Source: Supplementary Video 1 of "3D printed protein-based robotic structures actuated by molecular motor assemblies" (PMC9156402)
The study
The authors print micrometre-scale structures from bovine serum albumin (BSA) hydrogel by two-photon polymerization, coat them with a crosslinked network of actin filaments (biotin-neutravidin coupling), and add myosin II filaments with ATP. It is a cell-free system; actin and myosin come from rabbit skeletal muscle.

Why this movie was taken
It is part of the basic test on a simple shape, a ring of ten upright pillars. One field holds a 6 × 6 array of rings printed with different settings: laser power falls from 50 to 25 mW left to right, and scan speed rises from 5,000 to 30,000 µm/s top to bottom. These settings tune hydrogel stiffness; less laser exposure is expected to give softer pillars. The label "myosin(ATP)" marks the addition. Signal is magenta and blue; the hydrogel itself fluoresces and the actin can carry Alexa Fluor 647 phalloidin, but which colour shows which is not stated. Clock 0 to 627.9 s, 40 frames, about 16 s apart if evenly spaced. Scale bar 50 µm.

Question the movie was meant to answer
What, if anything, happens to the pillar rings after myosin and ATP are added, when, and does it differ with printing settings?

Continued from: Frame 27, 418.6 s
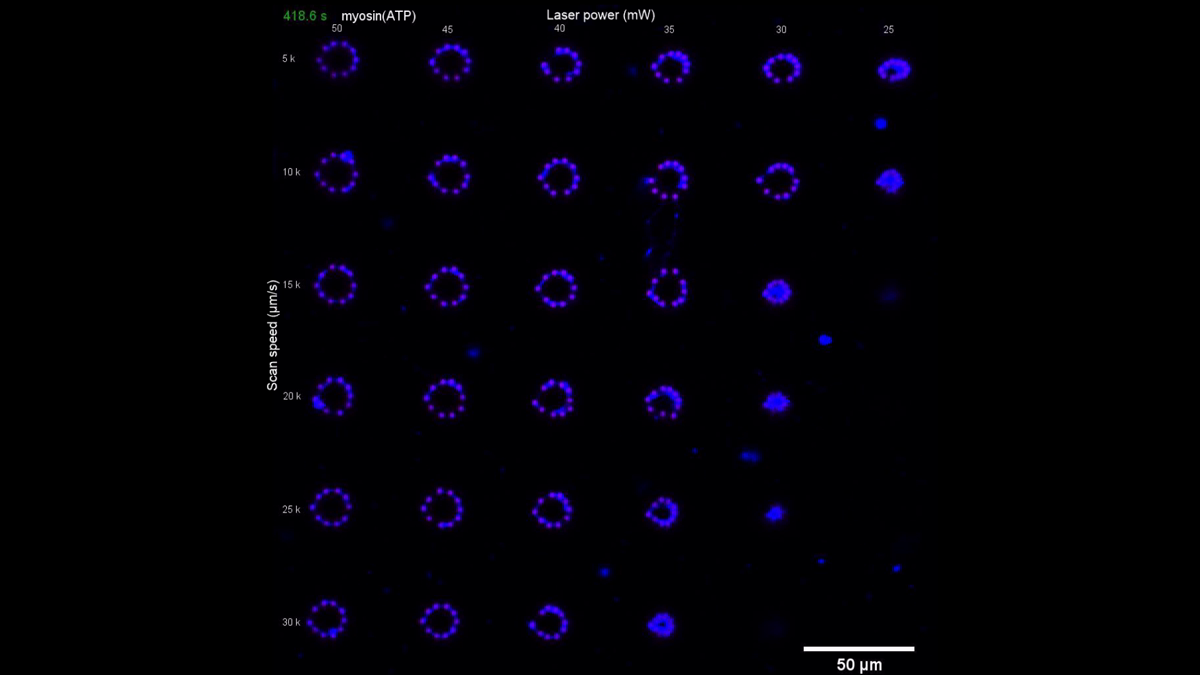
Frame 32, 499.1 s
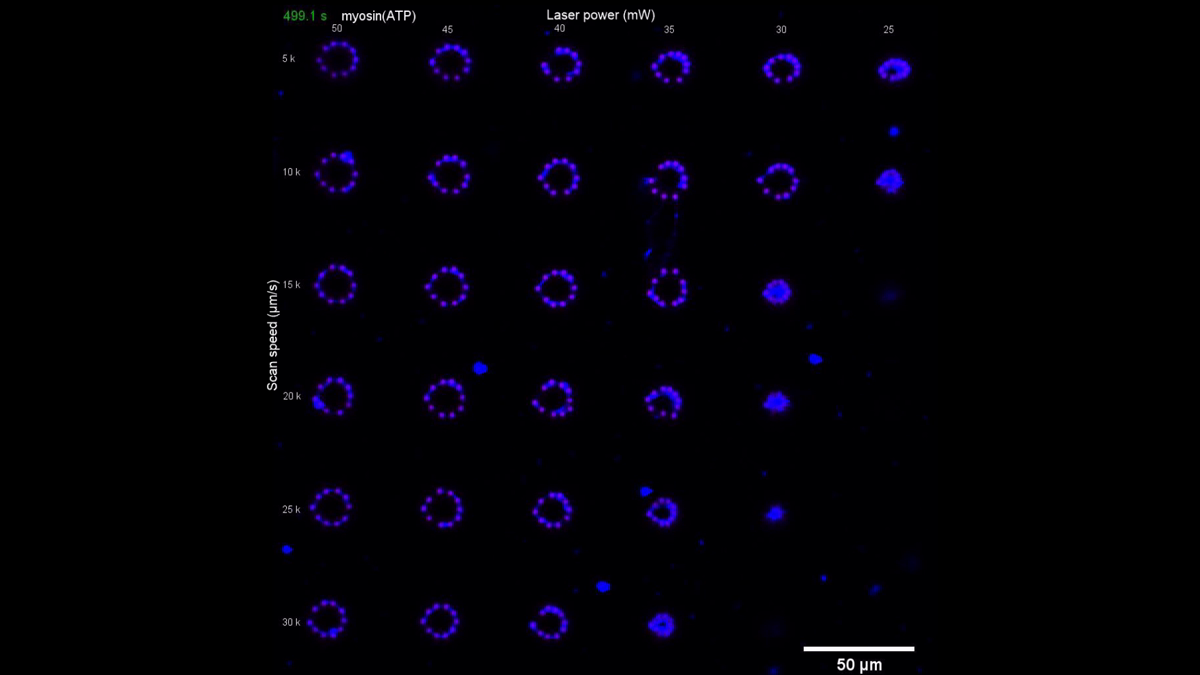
The actin-myosin coats bring the array close to a steady state. The filled rings at 30 mW (15,000-25,000 µm/s) and 25 mW (10,000 µm/s) neither tighten nor relax clearly, and the 35 mW, 30,000 µm/s ring stays narrow. A last slow narrowing remains in some open rings: about 0.3-0.4 µm over 80 s at 35 mW, 25,000 µm/s, 45 mW, 30,000 µm/s and 30 mW, 10,000 µm/s, and 0.2 µm or less in most others. A late second phase of contraction is therefore not seen, but the hold still cannot separate active tension from a locked network or rigor.

Unanchored clumps, probably actomyosin, keep drifting toward the faster-scan rows, but with slightly different sideways paths. Some brighten into focus and then slow: one hangs about 7-8 µm from the nearest pillar of the 35 mW, 25,000 µm/s ring after about 467 s, and one beside the 30 mW rings drifts at roughly 0.15 µm/s. Fading flow, settling or contact with the surface could explain this. The nearby ring shows no sideways distortion, so the clump is not visibly pulling on it.

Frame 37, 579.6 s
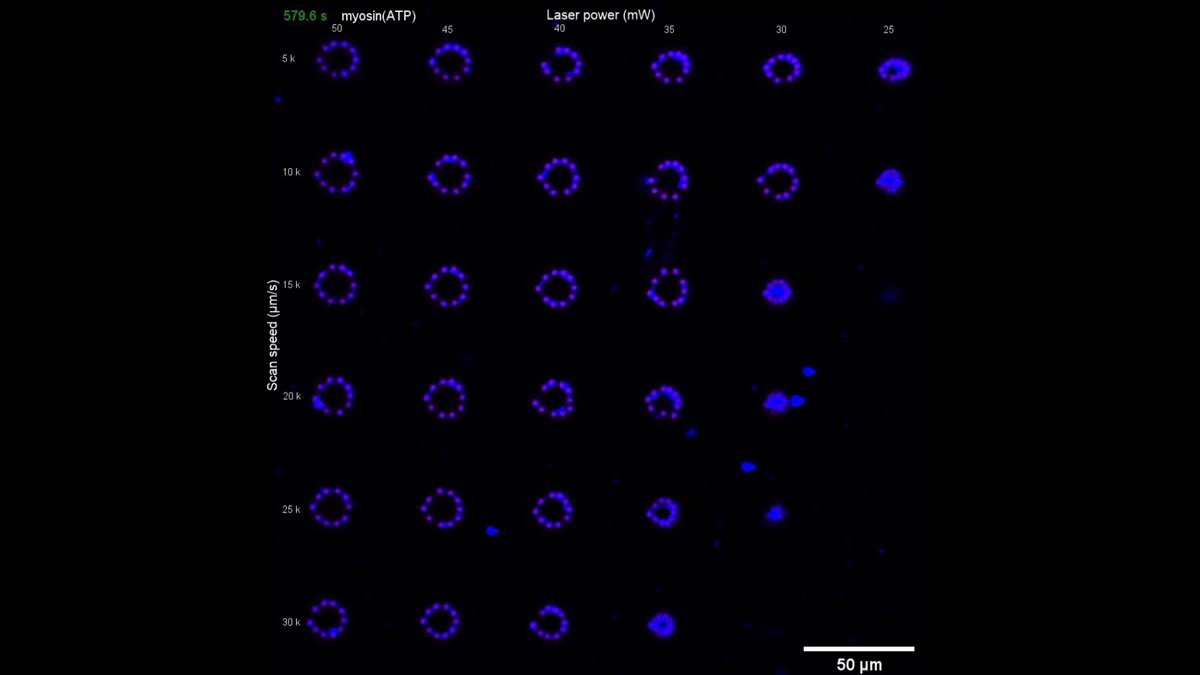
The actin-myosin coats still hold the rings, and the slow creep has now stopped as well. Rings closed at 30 mW (15,000-25,000 µm/s) and 25 mW (10,000 µm/s) stay packed, the 35 mW, 30,000 µm/s ring stays narrow, and open rings change in diameter by about 0.1 µm or less over 80 s. Nothing new separates active tension from a locked network or rigor.

The fluid is what changes. Unanchored clumps, probably actomyosin, lose most of their common drift; several brighten or fade nearly in place, as if moving through the focal plane as flow weakens, although vertical direction is not resolved. The clump beside the 35 mW, 25,000 µm/s ring fades out by about 563 s, so it was not firmly held there.

Another clump comes into focus beside the closed 30 mW, 20,000 µm/s ring and shifts toward it by about 2 µm over 48 s, until it abuts the coat. Residual drift could explain this as well as actin contact; the ring does not respond, so pulling is not shown.

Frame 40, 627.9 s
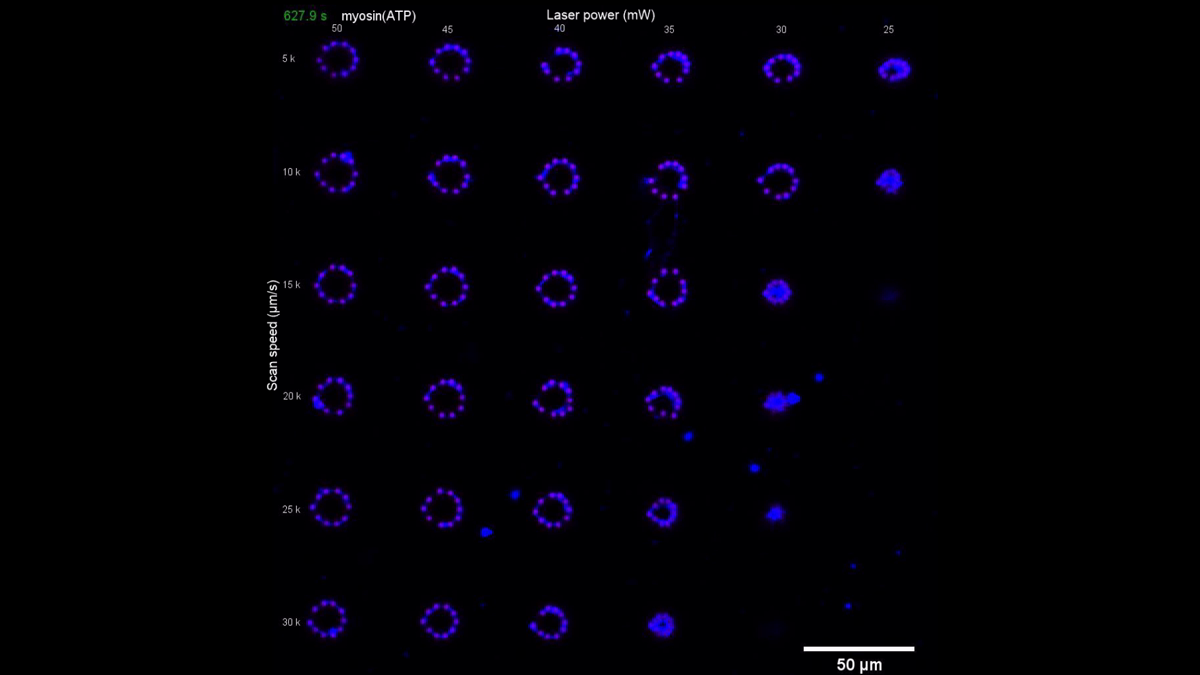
The actin-myosin coats end the movie holding what they gained: the closed 30 mW rings (15,000-25,000 µm/s) and 25 mW, 10,000 µm/s ring stay packed, the 35 mW, 30,000 µm/s ring stays narrow, and stiffer rings stay open but narrower than they began. After myosin and ATP, inward bending was measurable in soft rings by 97 s. These reached nine-tenths of their narrowing between about 225 and 320 s, most stiffer ones between about 340 and 435 s. The final loss runs from about 5% at 50 mW to more than half in the softest rings. That fits pillar stiffness setting the response, but stiffness was not measured and actin coverage also varied. Active tension, a locked network and rigor remain possible reasons for the hold.

Unanchored clumps no longer share one direction. The one touching the closed 30 mW, 20,000 µm/s ring moves perhaps 2 µm further onto it, while two nearby clumps shift 3-5 µm the opposite way. Uniform drift therefore explains its approach poorly; local flow, or actin and myosin bridging it to the coat, is likelier. The ring itself does not deform.

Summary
Myosin II probably uses ATP to slide crosslinked actin filaments coating the BSA pillars, and the tension bends the pillars inward until their elasticity or crowding resists. Rings keep their 17 µm pillar-to-pillar diameter until the addition, marked by 80.5 s; disturbance near 64 s was probably flow. By 96.6 s presumed actin gathers into patches and the softest rings have already narrowed by 3-5%. At 177 s the 30 mW, 25,000 µm/s ring has lost almost half its width. The softest rings pack closed between about 225 and 290 s, while stiffer rings creep inward until roughly 420-500 s. Then all hold without recoil to 628 s, as free clumps drift nearby. Blurring and dimming of stiff pillars at 97-129 s is best explained by a focus shift, not by actin torn away.

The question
Answered for what, when and with which settings; the cause is only partly shown. After myosin and ATP, nearly every readable ring contracts, to a graded extent. Final losses of diameter are about 5% at 50 mW (10,000-15,000 µm/s), 6-10% at 45 mW up to 25,000 µm/s, 19% and 24% at 45 and 40 mW, 30,000 µm/s, 27%, 40% and 53% at 35 mW (20,000, 25,000 and 30,000 µm/s), and about half or more at 30 mW (15,000-25,000 µm/s) and 25 mW (10,000 µm/s). Softer rings also finish earlier, reaching half their narrowing at about 145-180 s against 190-275 s for most stiffer ones. The smallest changes could include a focus effect. The weakest prints are lost or unreadable. Stiffness is unmeasured, actin coverage varies, and no control lacks myosin or ATP.

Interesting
1. Contraction is built from local links. In 18 of 20 rings at 50-35 mW, neighbours with more presumed actin between them at 177 s end up closer (typical rank correlation 0.66). In 13 of the 20, at least one gap, usually poorly bridged, widens by 0.4-1.2 µm, so the ring contracts as arcs and opens elsewhere. Fairly sure; test by cutting single bridges with a laser.

2. Exposure does not order the rings completely. At 30 mW the 10,000 µm/s ring, with little actin between its pillars, narrows by 18%, less than the more exposed 5,000 µm/s ring at 25%, while 15,000 µm/s narrows by 49%. Force probably varies with actin coverage as well as stiffness. Sure of the pattern, unsure of the cause; test by measuring pillar stiffness with AFM and contraction at matched coverage.

3. Closed rings hold for minutes without recoil, and this movie alone cannot choose among active tension, a locked network and rigor. In the study's companion movie of pillar pairs (Supplementary Video 3), pairs drawn together in 0.5 mM ATP partly reopen in 4 mM ATP, and many close again after a wash to 0.5 mM. There, bent pillars store elastic energy and the hold depends on ATP, which argues against a permanent lock. Whether that applies here is a guess; raise ATP after closure and look for recoil.

